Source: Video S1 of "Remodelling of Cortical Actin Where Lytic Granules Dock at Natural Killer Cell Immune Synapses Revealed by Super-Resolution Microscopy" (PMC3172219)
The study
The authors use optical tweezers with live confocal microscopy, and separately super-resolution microscopy of fixed cells, to study how receptors, actin and lytic granules are organised where an NK cell meets a target cell or a coated surface.

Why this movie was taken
It follows the activating receptor NKG2D at a contact between two live cells. The NK cell is from the human line NKL, expressing NKG2D tagged with GFP (green). The target is a Daudi B cell expressing MICA, a ligand for NKG2D; no label is described for it. In these experiments tweezers place the target cell against the NK cell so that the contact lies in the imaging plane and is seen face-on. Single panel. Stated rate 1 frame per second; the printed clock (h:min:s) runs from 0 to 5 min 38 s over 261 frames, about 1.3 s per frame on average. It is not stated whether clock zero is the exact moment of contact. Printed scale arrows: X 5 µm, Y 3 µm.

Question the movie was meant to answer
How is NKG2D distributed at the contact between an NK cell and its target, and does this change with time?

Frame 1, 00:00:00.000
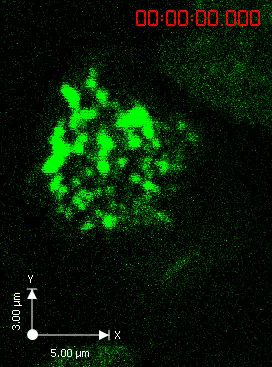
A natural killer cell is deciding whether to kill, and its activating receptor NKG2D is already gathered into many separate clusters across the contact with its target. NKG2D binds stress-induced ligands such as MICA, carried here by the Daudi cell. It has almost no signalling tail of its own, and in human NK cells it works through the adaptor DAP10, which recruits PI3K and Grb2–Vav1. This promotes actin remodelling, adhesion and, if activation outweighs inhibition, delivery of lytic granules. In other lymphocyte synapses, receptors often form peripheral microclusters that actin flow carries inward, so the test is whether NKG2D does the same, stays dispersed or coalesces.

Seen face-on, NKG2D-GFP occupies a patch about 10 µm across. Small clusters of roughly 0.5–1 µm are scattered through it, while larger, elongated aggregates of 2–3 µm lie along one flank and in the adjacent part of the interface, leaving the opposite flank dimmer. No single central cluster or complete ring exists yet. The asymmetry may mean that adhesion is tighter or older on that side, though a tilted contact would look similar. The largest aggregates are saturated, so their receptor densities cannot be compared. Because clock zero may not be first touch, some clustering probably preceded this frame.

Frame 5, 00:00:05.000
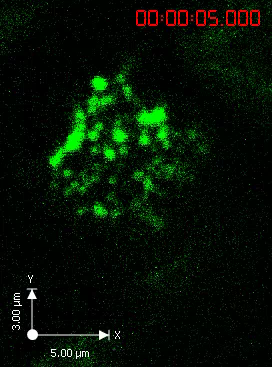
The NKG2D clusters are being carried together, as if embedded in one connected sheet of membrane and cortex, rather than drawn to the centre. The mosaic stays recognisable but turns clockwise by roughly 14° and drifts; the cluster at the upper end of the bright flank travels about 2 µm in 5 s. That is faster than actin flow in T-cell synapses, which averages about 0.09 µm/s (PMC2912367), and clusters on opposite sides move in different directions while keeping roughly their spacing. One or both cells are therefore probably rolling or twisting, perhaps against the trap, although active cortical movement could contribute.

Small-scale remodelling accompanies this: the cluster at the flank's upper end changes from elongated to compact, and the bridge between two central clusters thins by 4 s and is lost by 5 s, which could reflect receptor rearrangement or changing membrane apposition. The abrupt dimming in the last second affects neighbouring cells and the dark background between cells alike, so it is probably a detection change, not receptor loss or internalisation.

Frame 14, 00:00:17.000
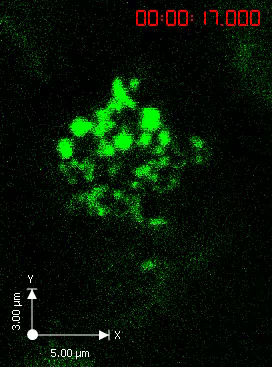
The NKG2D clusters are now rearranging relative to one another, merging in some places and separating in others, while the whole array rocks sideways and shrinks slightly. The uppermost cluster closes on the large aggregate across the upper interface from roughly 4 to 2.8 µm, joining smaller neighbours into a continuous branched band by 16 s. Meanwhile the long flank aggregate loses its connecting bridge between 11 and 13 s, leaving two compact clusters, and the large aggregate rounds up from a bar. A lone small cluster brightens about 3 µm beyond the lower edge from 16 s, perhaps as that membrane comes into contact or focus.

The motion reverses: the uppermost cluster goes about 1 µm one way by 9 s, 0.7 µm back by 13 s and 1 µm forward again by 17 s, and clusters across the array share these swings. At about 0.2 µm/s they fit rocking cells better than steady cortical flow, so the small net clockwise turn says little about flow. Distances within the array still shorten by about 12%, so mild contraction or tilt contributes. Two central clusters nearly fuse, then appear distinct again at 17 s, and the lower half still holds dim, scattered small clusters. No single central accumulation has formed.

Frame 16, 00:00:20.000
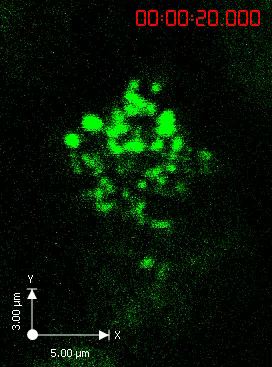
The NKG2D array is again moving as one connected sheet, turning clockwise by about 6–7° and shifting sideways by 0.7–0.9 µm in 3 s. Clusters on the brighter flank move up along it, those across the upper interface sweep sideways and those on the far flank descend, while the lower clusters barely move, so the pivot lies in the dimmer half. The small uppermost cluster reaches nearly 0.5 µm/s, yet the two flank clusters keep their spacing of about 1.7 µm. That pattern favours twisting of one or both cells over inward actin flow. Clusters are probably held in place by cortex, MICA binding or both, but the movie cannot say which.

Local remodelling is modest. The branched upper band shortens and its tip pinches into a separate knob, while the central cluster flattens toward its neighbour. Bright clusters still surround a dim gap about 2 µm wide, perhaps where membranes or receptors are locally excluded, but no central accumulation has formed.

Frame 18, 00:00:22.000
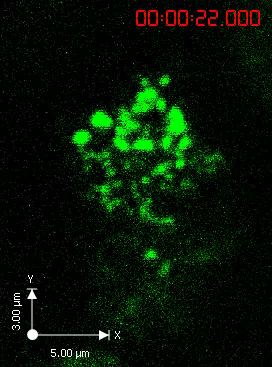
The NK–target contact is now mostly sliding sideways as a unit, not turning. Both bright-flank clusters, the central bar and the large aggregate opposite all move about 0.6–0.7 µm the same way in 2 s, with almost unchanged spacing. Clusters deeper in the dim half lag, moving sideways only about 0.3 µm, and the lowest shifts upward toward the rest. This is a slight shear rather than rigid rotation, so the pivot I placed there does not hold for this interval. A shared speed near 0.3 µm/s fits whole-cell drift or rolling better than inward flow. The lag could mean that the sheet deforms, perhaps through locally different anchorage, or that the contact is tilted.

NKG2D remodels on a smaller scale. The branched upper band compacts, then lengthens again, leaving two small clusters beside it, while a discrete cluster at the far edge becomes diffuse, perhaps by dispersing or leaving focus. The bright clusters still surround the dim gap, which travels with them, suggesting a real feature of the interface.

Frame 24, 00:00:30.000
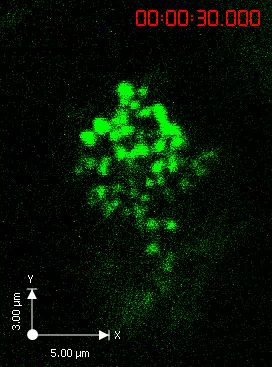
The contact is contracting slightly again, with NKG2D clusters on opposite sides moving inward together. The bright-flank and far-flank clusters approach by roughly 0.9 µm in 8 s, while the lowest clusters rise as the central bar descends. Each side moves at about 0.05 µm/s, a plausible speed for actin-driven inward flow, although a change in contact curvature or tilt could also foreshorten the array. The uppermost cluster instead sweeps toward the bright flank at about 0.2 µm/s, reversing its earlier direction. The earlier clockwise motion was therefore not steady, which favours wobbling cells over a persistent swirl.

NKG2D also condenses locally. The two flank clusters, long held 1.7 µm apart, close mainly after 26 s, touch at 29 s and remain distinguishable at 30 s. Two central clusters link, a curved strand in the dim half resolves into two puncta, and the upper band splits into a compact knob and fragments. Receptors probably coalesce along some strands while others break. The dim gap persists inside its ring of clusters, so convergence has not produced a central cluster.

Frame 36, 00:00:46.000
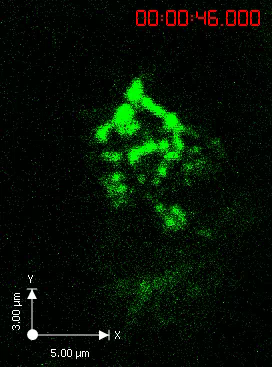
NKG2D is condensing from separate puncta into a network of strands and larger patches, bordering the contact rather than filling its middle. Between 38 and 46 s, clusters from the apex down the far flank join into a nearly continuous arc. The central bar lengthens toward it, and the upper bright-flank cluster fuses with an inner neighbour. The dim gap therefore becomes more fully enclosed. Actin bundles or arcs could align receptors this way, but a membrane fold rich in NKG2D would look similar.

The dim half consolidates too: its scattered puncta thin out and two loose patches remain. One forms as the lowest bright cluster travels about 2 µm upward and sideways, near 0.12 µm/s, and joins two others, so merging explains at least part of the thinning, though defocus may add to it. This extends the earlier contraction, but the path is not directly centripetal, so cell rotation may contribute. The bright-flank pair's earlier approach was reversible: it reopens to about 1.8 µm by 38 s, with a thin bridge at 46 s.

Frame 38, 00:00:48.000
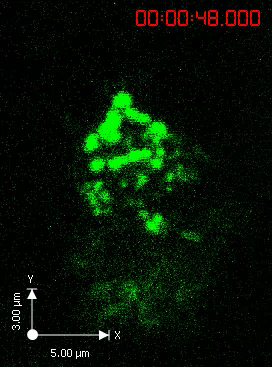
The whole NK–target contact is shifting again, carrying the NKG2D network about 1.1 µm sideways and down in 2 s. The apex, both flanks, the central bar and even the faint lower signal move in nearly the same direction, at close to 0.5 µm/s. That uniformity points to whole-cell rolling or drift, perhaps from a jolt in the trap or stage: the apex was serrated at 47 s, so it was probably displaced while being scanned. The lower clusters move slightly farther sideways than the apex, implying modest shear, but there is no inward convergence.

Within this moving array, NKG2D joins and breaks locally. The upper bright-flank aggregate extends to the apex, and the bar absorbs the cluster at its end, while the lower loose patch tightens into a compact cluster. The far-flank arc instead separates into beads, so its near-continuity was short-lived. Strain or reorganising cortex could do this, though a small focus change could also alter the thin bridges. The dim gap survives the shift.

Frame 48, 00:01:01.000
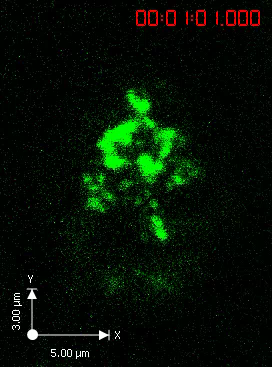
NKG2D is reorganising from a bar and beads into a broken ring around the dim gap. The decisive step is the bar's rupture between 52 and 55 s: after fusing with the lower bright-flank cluster, the bar splits. One piece stays with that flank, while the other condenses with neighbouring puncta. By 61 s the bright-flank clusters form a C, and the far-flank beads form a strand meeting the second piece, leaving an opening of about 1 µm where the bar broke. Receptors are probably redistributed as a strained cortical strand snaps and recoils, though a flattening membrane fold could look similar. The ring is only 4–5 µm wide and off-centre, so it is not a whole-synapse ring, and nothing here shows granule delivery.

The rapid slide has subsided; the apex moves about 1.1 µm in 13 s while the lower clusters barely shift, so the array is sheared or slightly rotated. The apex's link to the bright flank thins and is lost, and the lowest cluster stretches into a rod nearly 2 µm long. The faint signal beyond it shrinks, perhaps from tilt or defocus.

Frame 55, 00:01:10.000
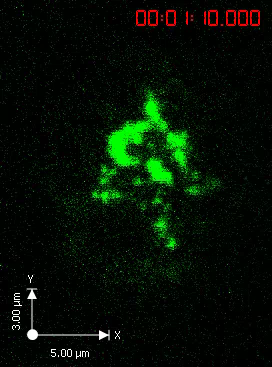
The NKG2D ring is breaking and rejoining at different points rather than maturing toward closure. The clusters of the bright flank merge into one smooth crescent as the notch between them fills. From about 68 s the lengthening apex cluster links to that crescent's upper end, narrowing the upper opening. Meanwhile the far-flank strand pulls off the lower fragment of the old bar by about 64 s and is still separate at 70 s. The ring is therefore a labile chain of clusters, probably reshaped by cortical tension and receptor coalescence, although small height changes could also alter the thin links.

Clockwise turning resumes: the dim half's bright-side patch rises about 0.5 µm while the opposite puncta descend about 0.7 µm. In the last two seconds most clusters also shift sideways together. This again suggests wobbling or rolling cells, not inward flow. The lowest rod, earlier stretched, bends and resolves into two puncta, perhaps by fission under shear. The dim gap persists, with no central accumulation.

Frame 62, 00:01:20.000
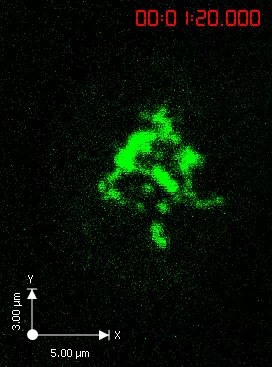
The NKG2D clusters are linking into a wider network of strands, so the single broken ring I followed is becoming part of a mesh. From about 76 s a strand joins the bright-flank crescent to the dim half's patch. The crescent straightens as its lower horn thins to a faint thread toward the bar fragment. On the far flank, loose puncta sharpen into a strand with a weak link up to the large cluster. Receptors may be aligning along cortical actin or membrane ridges, which this movie cannot separate.

The apex and far flank shift about 1 µm down and sideways, mainly between 73 and 76 s, while the lower patch stays almost still and the lowest cluster swings slightly the other way. This is clockwise turning of roughly 8° with some shortening of the array, so rolling or tilting is more likely than convergent flow. The lowest puncta rejoin as a rod, so their suggested fission was at most temporary. The dim gap persists.

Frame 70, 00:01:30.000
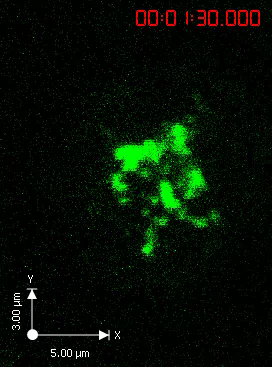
The contact is turning clockwise again, and NKG2D is carried with it. The apex crosses about 1.7 µm toward the far flank, which descends about 1.5 µm, while the lowest rod swings the other way and the bright-side patch rises about 0.9 µm. Together this is roughly 15–20° in 10 s, spread over the interval rather than one jolt. Clockwise turning has now recurred since about 1 min, so "wobble" undersells it; sustained rolling, or torque from a swirling cortex, is possible. The array also shortens by roughly 10%, through mild contraction or tilt.

The mesh I described was temporary. The strand from crescent to patch thins and breaks by about 89 s, leaving a compact patch, and the crescent becomes two blunt lobes. The far-flank strand loses its link to the large cluster but stays joined to the bar fragment, while the lowest rod draws out a thin tail. Clusters therefore outlast their bridges, probably because shear breaks the weaker links. Bar and crescent separate, widening the dim gap; nothing coalesces centrally.

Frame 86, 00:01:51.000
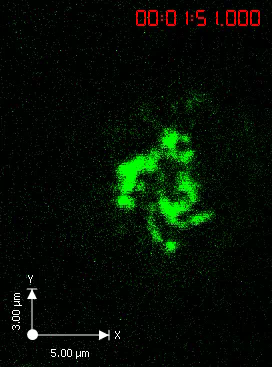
The contact has turned back anticlockwise, so sustained rolling or a persistent cortical swirl, which I suggested last time, now looks less likely than reversible twisting of the cells. Mostly between 94 and 104 s, the bright-side patch descends about 1.2 µm while the lowest cluster swings about 1.5 µm toward the far flank; the apex-to-lowest axis turns roughly 15°. The far flank does not rise to match, so the NKG2D array also deforms.

NKG2D meanwhile condenses into curved strands. The far-flank large cluster elongates and fuses with the bar by about 104 s into a hook that persists, the loose strand below consolidates into a rod, and the apex opens into a C around a hole of roughly 0.5 µm. The crescent bends down nearly to the patch. Receptors may be lining actin-defined boundaries, though membrane ruffles could look alike. The main dim gap is bordered above and on both flanks but still open below, and no central cluster has formed.

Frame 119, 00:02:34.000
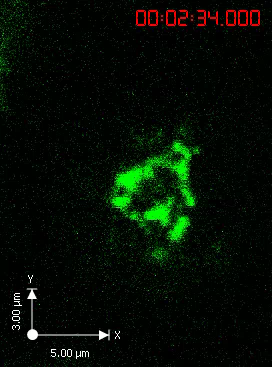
NKG2D is now settling into a nearly closed ring around the dim gap, and this pattern lasts longer than the earlier chains. The hook on the far flank breaks into beads by about 125 s, leaving the old bar as a compact cluster at the ring's base. From about 133 s the beads and the lower part of the apex join into a strand down that flank, and by 139 s an arc links it to the bright flank. A thin beaded thread closes most of the lower bright-flank side. The basic outline holds to 154 s, so my view that the ring was not maturing toward closure now needs revising.

The array turns clockwise only about 10° in 43 s, so weaker shear may let links survive. The ring, about 5 µm across, could follow a cortical actin boundary or a membrane ridge. Receptors may be excluded from its middle, but faint signal remains there and neither actin nor granules are labelled. The lower strand and lowest cluster fade, through dispersal or defocus, while the lower far-flank cluster becomes a separate rod.

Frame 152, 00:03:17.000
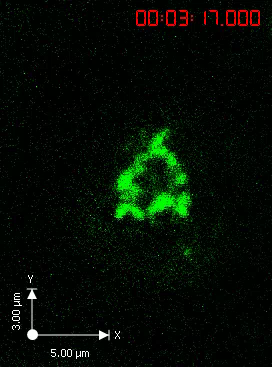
The NKG2D ring keeps its outline while the contact turns, but it is not sealed: a break widens in its far flank. The array swings anticlockwise by about 24°, roughly two-thirds of it in the first 20 s: the apex moves more than 1 µm toward the bright flank, the far flank rises and the small lowest cluster drifts the other way. Because the outline survives this, my suggestion that weak shear was what preserved it looks less convincing. The direction reverses again, consistent with twisting cells.

NKG2D still redistributes along the ring. The far-flank strand parts from the rod below it, leaving a gap of about 0.5 µm between roughly 180 and 194 s, while the rod rises about 1.5 µm and by 197 s joins the base cluster. The bright-flank aggregate first broadens, then thins into a strand by 174 s, and its lower end becomes a chevron by 190 s. Receptors may be spreading along a cortical boundary while some joints stretch open, though defocus or bleaching could add to the thinning. A narrow seam also persists between chevron and base cluster. The outline shrinks slightly, to about 5 µm across, and the dim centre, about 2 µm wide, persists without a central cluster.

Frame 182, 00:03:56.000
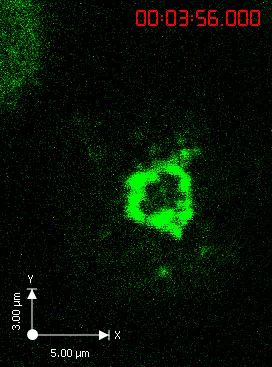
NKG2D has gathered into a nearly continuous ring, still with no central accumulation. The bright-flank chevron meets the base cluster by about 210 s, the earlier far-flank break fills in, and the angular outline then rounds from about 5 to 4.7 µm across while the dim middle stays roughly 2–2.5 µm wide. A narrow seam still shows intermittently at the lower bright flank. This suggests that receptors are coalescing along a boundary that is tightening a little, perhaps through actomyosin tension, although a shrinking membrane ridge could look similar.

The apex forks around a small hole, then its outer part loosens into a faint spur, so some receptors disperse or leave the plane as the ring rounds. At 214 s the ring thickens from one frame to the next, but the dark, cell-free background brightens by about half at the same instant. That is a detection change, not receptor recruitment, and it makes the ring look thicker and more continuous from then on.

The contact turns clockwise again by about 20°, yet the ring holds. The diffuse body arriving nearby is probably another NKG2D-GFP-expressing cell, not yet touching this contact.

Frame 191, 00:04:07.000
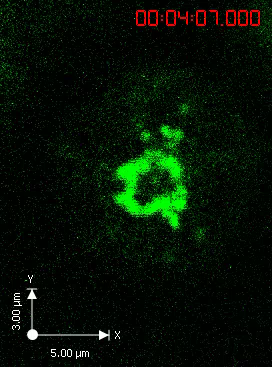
The NKG2D ring is holding its size while its edge is reshaped, so the tightening I described has paused. It stays about 4.7 µm across around a similar dim middle, but the bright flank buckles inward: from about 239 s a notch forms on its outer side, about 0.5 µm deep by 243 s, and persists. The base cluster flattens into a band and a tail projects more distinctly outside it. Uneven cortical tension could pull in weakly anchored stretches while clusters on either side stay put, though a bending membrane ridge could look similar.

Outside the ring, the faint apical spur separates by about 242 s and condenses into small clusters roughly 0.5 µm farther from it. These receptors are therefore not being drawn inward at present. The whole contact drifts about 1 µm with slight anticlockwise turning, while the lowest cluster fades, perhaps through tilt. The neighbouring fluorescent body fades or leaves without joining the contact.

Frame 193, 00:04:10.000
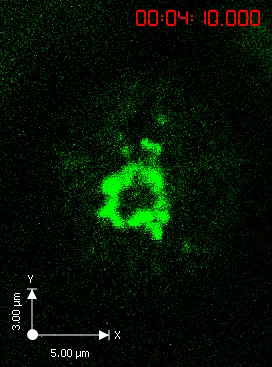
The NK–target contact is sliding as a unit, and the NKG2D ring rides along while one of its joints gives way. The ring, the tail beyond the base cluster and the small clusters outside the apex all move about 1.2–1.6 µm in the same direction in 3 s, near 0.5 µm/s. The outer apical clusters travel slightly farther sideways than the lowest one, so a few degrees of anticlockwise turning or shear accompany the drift. Whole-cell rolling or displacement in the trap explains this better than inward flow, since the ring keeps its size and its dim middle.

A narrow seam opens by 249 s between the lower bright flank and the base band and is still there at 250 s. It lies close to the earlier intermittent seam, so this is probably a persistently weak stretch parting under strain, though a small focus change could also thin it. The notch persists. The apical pair narrows into a short bar but does not rejoin the ring.

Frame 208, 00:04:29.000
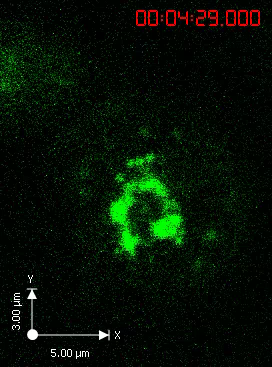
The NKG2D ring is opening into a horseshoe as receptors along its base condense away from the weak seam. The seam deepens steadily from about 259 s and is about 0.5–0.6 µm wide by 269 s. On one side the base band, having drawn in much of its tail, shortens into a compact cluster about 1.5–2 µm across; on the other, the lower bright-flank cluster pulls outward and its link to the cluster above thins. The far flank also becomes diffuse, so the near-continuous ring was not a stable endpoint. Cortical tension probably gathers receptors into the better-anchored clusters and empties the stretches between them, although membrane lifting out of focus at the seam would look similar.

The whole array turns anticlockwise by roughly 24°, including the clusters outside the ring, then slides about 1 µm after 265 s, again fitting cell twisting and rolling. Shear may help open the seam. The apical bar stays about 1.3 µm outside the ring, and the dim middle still gathers no central cluster.

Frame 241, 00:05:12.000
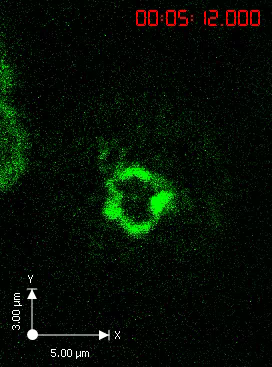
NKG2D is resealing its horseshoe into a closed ring, so the weak seam is a reversible break rather than the start of ring disassembly. A faint thread spans the seam by 276 s. Most of the closure follows 291 s, when the pointed lower bright-flank cluster bends inward and spreads sideways toward the compact base cluster, becoming a smooth arc by 312 s. Receptors on the flank probably flow or are pulled along a common cortical boundary, although membrane settling back into focus could add to the arc.

The array turns anticlockwise by roughly 20–30°, carrying the base cluster up onto the far flank, about 1.7 µm. Closure during this turning weakens my suggestion that shear opens the seam. The ring rounds to about 4.5 µm across, its middle still dim.

Receptors outside it fare differently: the apical bar loosens into a faint spur and the outlying puncta fade, through dispersal, bleaching or defocus. The neighbouring fluorescent cell has returned, its brighter rim fitting surface NKG2D, but makes no contact.

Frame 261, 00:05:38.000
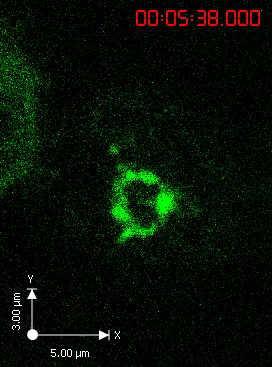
NKG2D keeps most of its ring as the movie ends, but the old weak seam partly reopens, and no receptors collapse inward. The ring stays about 4.5 µm across around a dim middle of roughly 2 µm, while the contact drifts about 0.5 µm and turning nearly stops. The apical arc resolves into two lobes by 321 s and is almost a single band again at 338 s. The bright-flank indentation fills out, and the old base cluster, now on the far flank, rounds up. Its link to the lower arc thins to a faint thread by about 328 s, leaving a break of roughly 0.4–0.5 µm that is still there at 338 s. This is the joint that parted before, so its closure was temporary; receptors may be poorly anchored there, though local defocus would look similar.

The lower arc draws out a pointed tail from 325 s, reaching about 0.7 µm outside the ring by 334 s. Receptors may be following a cortical strand or membrane fold. The apical spur condenses into a small cluster that remains outside.

Overall, scattered clusters became a dynamic ring, probably along a cortical boundary. Faint NKG2D signal persists inside it, so exclusion is incomplete, and neither actin organisation nor granule delivery is shown.

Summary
NKG2D on the NK cell binds MICA on the target and, as known from other work, signals through DAP10 to promote actin remodelling, adhesion and killing. Here the receptor was already in scattered clusters across about 10 µm at clock zero. During the first 30 s the clusters moved largely as a connected array that rocked, turned and shrank slightly around a dim gap. From 46 to 110 s they joined into strands, a broken ring and a temporary mesh, whose bridges repeatedly broke while the larger clusters mostly persisted. A nearly closed ring, just over 5 µm across, formed by about 139–154 s and tightened slowly to 4.7 µm by 236 s and 4.5 µm by 312 s, as most signal outside it faded. It opened into a horseshoe by 269 s, was nearly resealed from about 303 s, and partly reopened at the same seam from 328 s to the end. The array turned in both directions, so the cells probably twisted or rolled. Cortical tension may have shaped the ring, but actin was not imaged.

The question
NKG2D is unevenly distributed, and its pattern changes from many scattered clusters (0 and 30 s), through linked strands (80 s), to a ring around a dim middle about 2 µm wide (154, 236 and 338 s). The ring is dynamic: one seam opens, closes and opens again. No lasting central cluster forms. The movie answers clearly for the visible pattern in this one contact, but only partly for NK synapses in general. In two companion movies of another NKL–Daudi conjugate, NKG2D clusters also become a ring, and lytic granules gather within it, but this movie has no granule label. Clock zero may not be first touch, bright clusters are saturated, and tilt or focus could alter dim regions. The whole field, cell-free background included, dims at 5 s and brightens by about half at 214 s, so brightness cannot be compared across those moments. The movie cannot show receptor density, signalling or the cause of the ring.

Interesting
1. The dim gap appears by about 20 s, long before the ring closes, and seems to travel with the contact while the clusters around it are rebuilt. NKG2D may assemble around an existing cortical or membrane domain; in other NK synapses actin spans the interface with only small clearances (PMC3172191), so the gap need not lack actin. Moderate confidence that the gap comes first; low about its nature. Image NKG2D with F-actin, lytic granules and a membrane dye, adding super-resolution.

2. Ring joints break and reseal while the ring's size falls only slowly, and its lower bright-flank seam is repeatedly weak. A shared boundary may guide receptors, with tension emptying weakly anchored stretches. High confidence in the visible reopening, low in the mechanism. Photobleach or photoconvert one arc, take rapid z-stacks, and inhibit myosin II or Arp2/3.

3. The array turns by about 55° clockwise over the first 95 s, then swings back and forth by 20° or more, ending with about 60° anticlockwise between 240 and 312 s. This could be cell twisting, which would load receptor bonds, or cortical swirling. Moderate confidence favouring twisting. Track marks on both cell surfaces alongside actin, and compare trapped with freely formed contacts.

